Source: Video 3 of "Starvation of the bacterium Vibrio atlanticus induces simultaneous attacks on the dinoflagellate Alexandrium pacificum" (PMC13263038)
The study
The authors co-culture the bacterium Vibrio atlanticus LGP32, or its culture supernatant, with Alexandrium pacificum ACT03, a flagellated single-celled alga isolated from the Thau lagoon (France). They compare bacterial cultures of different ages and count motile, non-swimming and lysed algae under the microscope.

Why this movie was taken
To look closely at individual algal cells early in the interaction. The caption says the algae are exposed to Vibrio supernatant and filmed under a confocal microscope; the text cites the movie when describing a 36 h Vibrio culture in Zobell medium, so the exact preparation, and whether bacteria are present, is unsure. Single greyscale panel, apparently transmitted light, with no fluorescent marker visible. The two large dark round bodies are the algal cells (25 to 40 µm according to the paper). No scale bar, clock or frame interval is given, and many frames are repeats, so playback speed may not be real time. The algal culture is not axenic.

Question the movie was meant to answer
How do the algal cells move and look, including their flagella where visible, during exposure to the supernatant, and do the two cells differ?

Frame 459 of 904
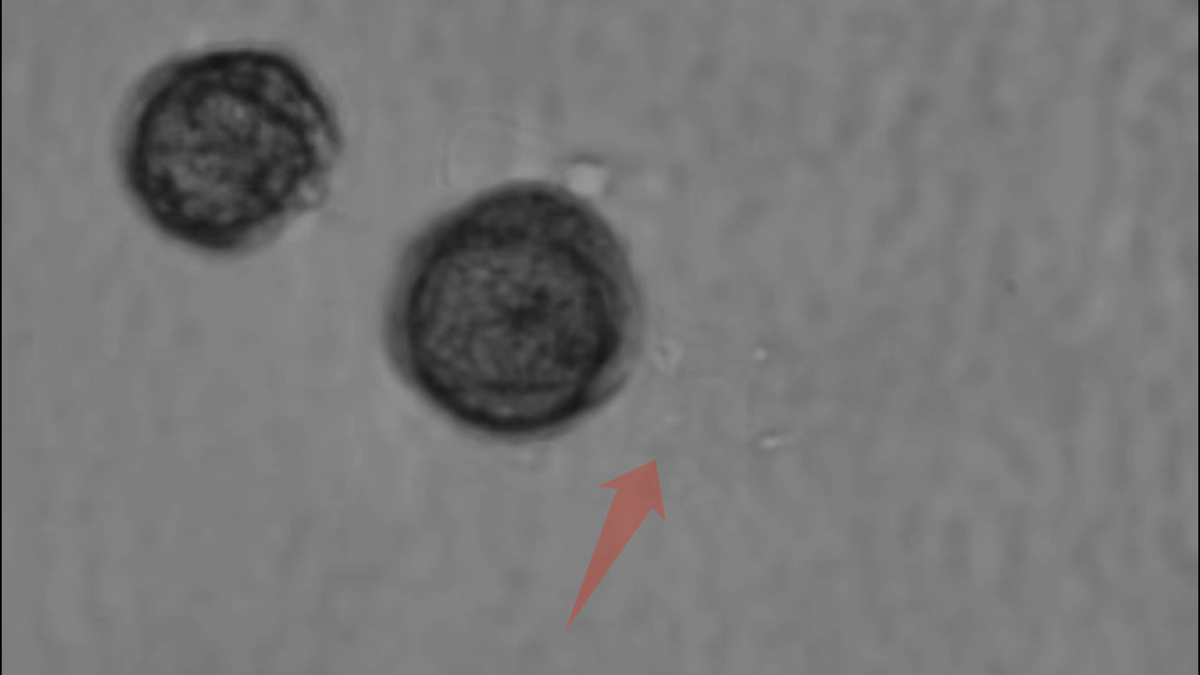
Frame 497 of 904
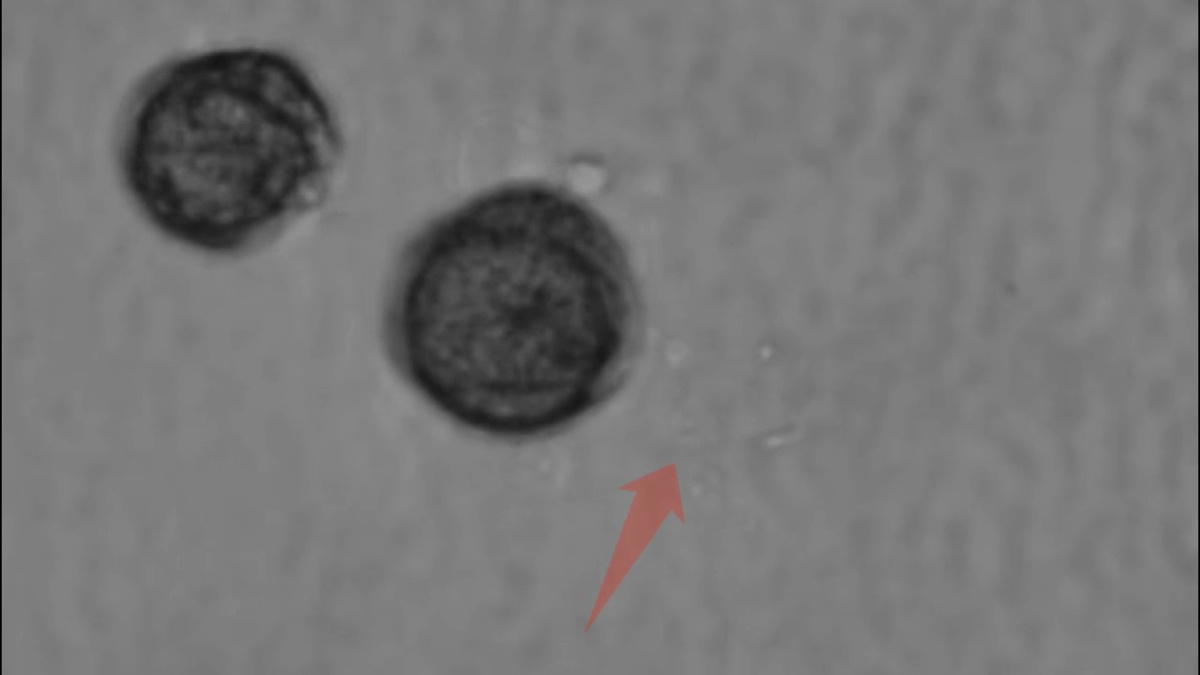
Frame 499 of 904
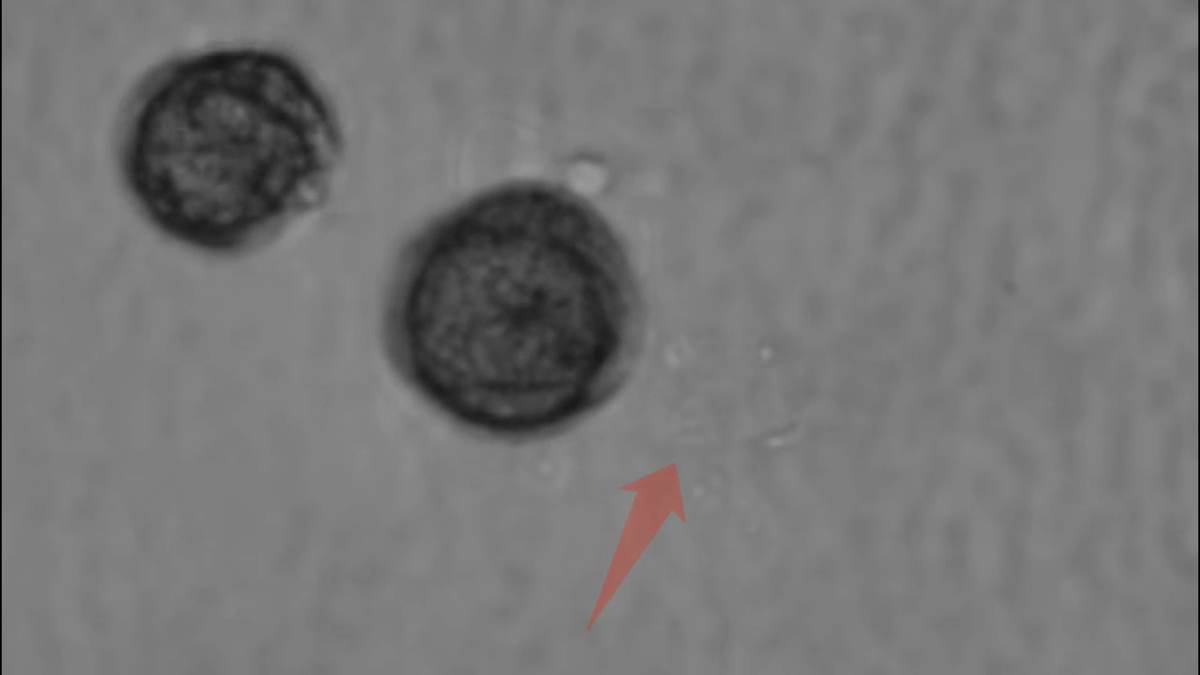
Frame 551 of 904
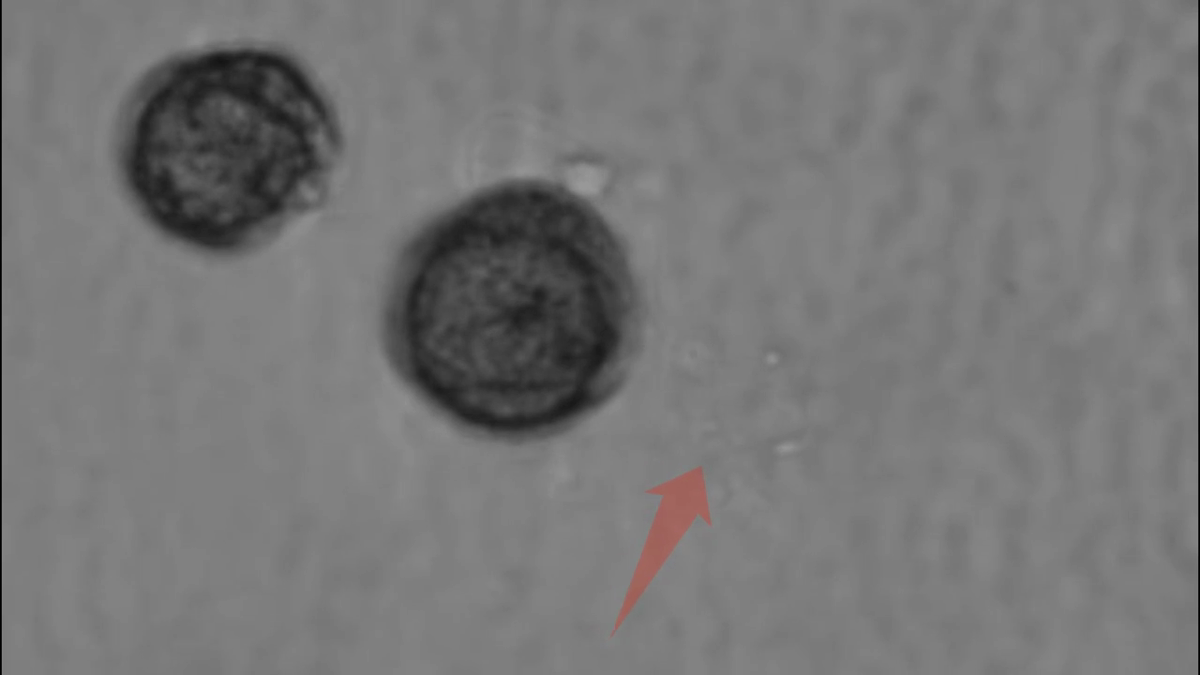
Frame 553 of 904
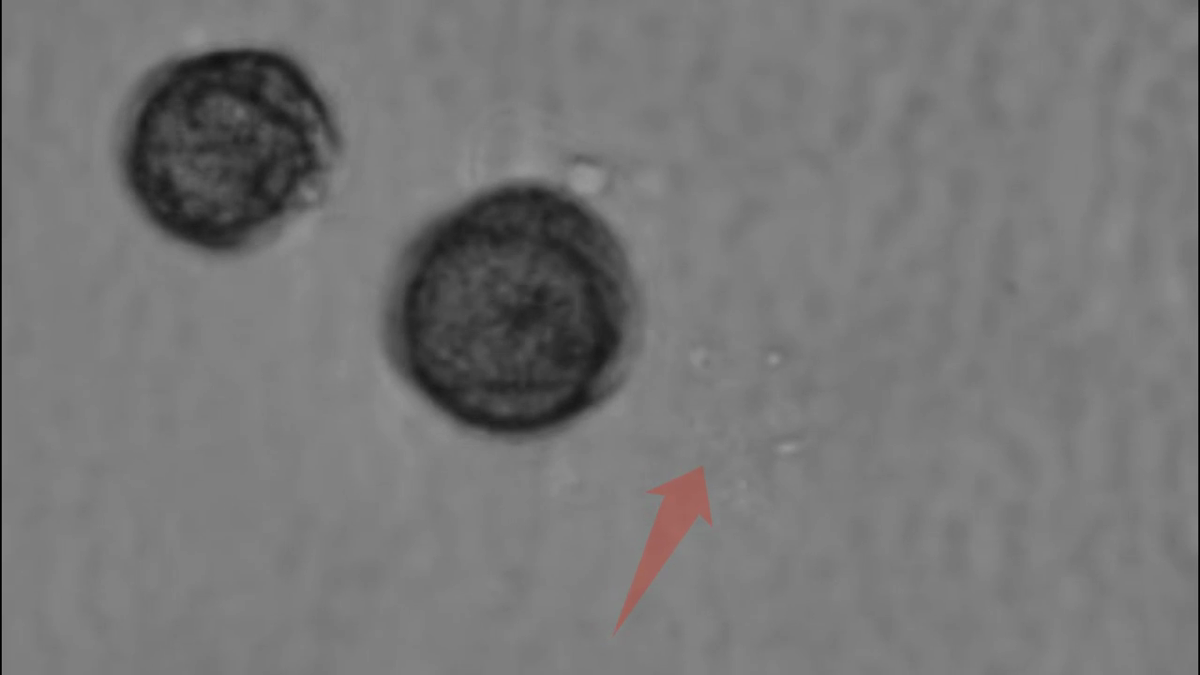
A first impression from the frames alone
A thin loop drifting beside the larger cell may be a detached, coiled flagellum. Seen: a faint looped outline lies near the advancing arrow around frame 722 and becomes a thin, nearly closed loop in frames 759–771, about a third of the cell's diameter across. It comes and goes with abrupt focus changes and shows no beat or link to the cell. The arrow follows the drift, so the authors are probably marking a free object. Established: stressed dinoflagellates can shed flagella, and detached flagella can coil. Inference: the loop could be a shed flagellum, which would make flagellar loss in an intact cell an early step before lysis. A vesicle rim, mucus, or a chance overlap of the rod-like particle with the faint rounded body could look the same.

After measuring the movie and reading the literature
Apparent coiled flagellum is probably overlapping drifting particles
The thin loop beside the larger algal cell is most likely a brief alignment of a rod-shaped particle, a rounded body and fainter material, rather than one coiled flagellum, although the paper itself says that this cell's flagellum has detached.

What this object is made of cannot be tested here: there is no tubulin stain, membrane dye, z-stack or untreated control. What can be tested is whether the loop is one object.

Alexandrium swims with two flagella, and the paper proposes that Vibrio products disable them before the bacteria attack. A shed flagellum beside an intact cell would picture that step. The first reader saw a thin loop in the second clip of Video 3 and suggested a coiled, shed flagellum.

One loop is visible, beside one cell, in frames 759-771. Whole-image jumps bracket it and most frames between are repeats, so it rests on two or three distinct pictures. Its bottom is a bright rod present from the start of the clip. Its right side is the edge of a disc that later appears as a clean ring. The left half is far weaker: 0.5 against 7.3 on the rod side.

Motion is the main test. The disc drifts at 0.39 px per frame and the rod at 0.17, and they go from about 39 px apart at frame 551 to 80 px at 903. The first reader named two speeds as the refuting result.

Some measurements go the other way. At a fixed position the left and top arc brightens from about 0.7 to 2.2-2.6 during the loop and fades by frame 799, so static texture alone does not explain it. Relative motion inside the loop window would be only about 2.5 px, too little to measure. Rod speed varies between windows from 0.12 to 0.32, and disc tracking is uncertain by up to 20 px. I therefore put chance alignment at about 85% and a single coiled flagellum at about 5%.

The authors' arrow does not mark the loop. It moves at 0.50 px per frame and stops near frame 731, before the loop forms. It accompanies a faint beaded cluster that may be their detached flagellum; shedding is not filmed, so this stays open. The left cell's attached flagellum in the first clip is a bright wavy strand.

Neither of two other movies opened shows a comparable loop in the frames sampled; Video 5 has vesicle rims and beaded debris.

The biology is the paper's own: its text says the flagellum detached from the right cell in Video 3, Figure 3A1 labels 'unhooked and degraded flagellum' beside intact cells, and Figure 5 places flagellum degradation before attack and lysis. Keyword reading of five algicide papers returned no flagellar-shedding passage. Nothing new remains: the loop adds no independent evidence for flagellar loss.

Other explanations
1) One coiled detached flagellum forming the loop: about 5%. For: size, thin look, and a left arc that brightens at 757-771. Against: bottom and right side belong to compact objects that exist before and after and move apart. A coil unwinding could also separate its ends, but the rod stays a rod and the disc ends as a clean ring. The left cell's attached flagellum in frames 1-457 appears as a bright wavy or beaded strand.
2) The rim of one larger vesicle: about 7%. For: the left arc brightens with the rest. Against: the loop centre is about 45 px from the disc centre, and the rod dominates the bottom. A vesicle remains plausible for the disc alone; Video 5 shows vesicle rims attached to a cell.
3) Mucus or extruded material forming the outline: about 3%; cannot be distinguished further.
Separate question, not a rival for the loop: the beaded cluster at the arrow tip is flagellar debris as the authors intend, perhaps 40% (a judgement). For: it co-moves with the arrow and a wavy strand shows in arrow-frame averages. Against: shedding is not filmed (splice, frames 457 to 459), no marker, non-axenic culture, similar debris in Video 5.

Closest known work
Nearest: PMC13263038, the source (opened as passages, Figures 2, 3, 3-supplement 1, 4 and 5): same movie and same claim of flagellar detachment before attack and lysis; the loop itself is not mentioned. Nothing is left as new: the loop probably is not a single object and the flagellar-loss idea is already stated.
Opened by keyword only, none returned an algal flagellum-shedding passage: PMC9605167 (Bacillus subtilis S3 on A. pacificum), PMC9024950 (Shewanella Y1 on A. pacificum), PMC3953379 (Vibrio sp. BS02 palmitoleic acid on A. tamarense), PMC10150927 (Pseudomonas Ps3 on Gymnodinium and Karenia), PMC10532897 (Shewanella on Prorocentrum). All share bacterial killing of dinoflagellates; they differ in bacterium, alga or readout.
Search results only, not opened: PMC5362807, PMC9030264.
That stressed dinoflagellates shed flagella is general knowledge and was not tested in a paper here.

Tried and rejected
My first claim that the left side of the loop is fixed texture was narrowed: at a fixed position its contrast rises during the loop. A first background subtraction ran out of memory, redone on a crop. One tracking script failed on a frame index, rerun. Greedy disc tracking forwards and backwards disagreed by up to about 20 px, so speeds come from straight-line fits and a block bootstrap. The idea that the arrow follows the loop was rejected: arrow 0.50, rod 0.17, disc 0.39 px/frame, and the arrow stops near 731. The temporal-variance map shows the left cell's moving flagellum in frames 21-457 (positive control); in the second clip the free material gives only drift streaks.

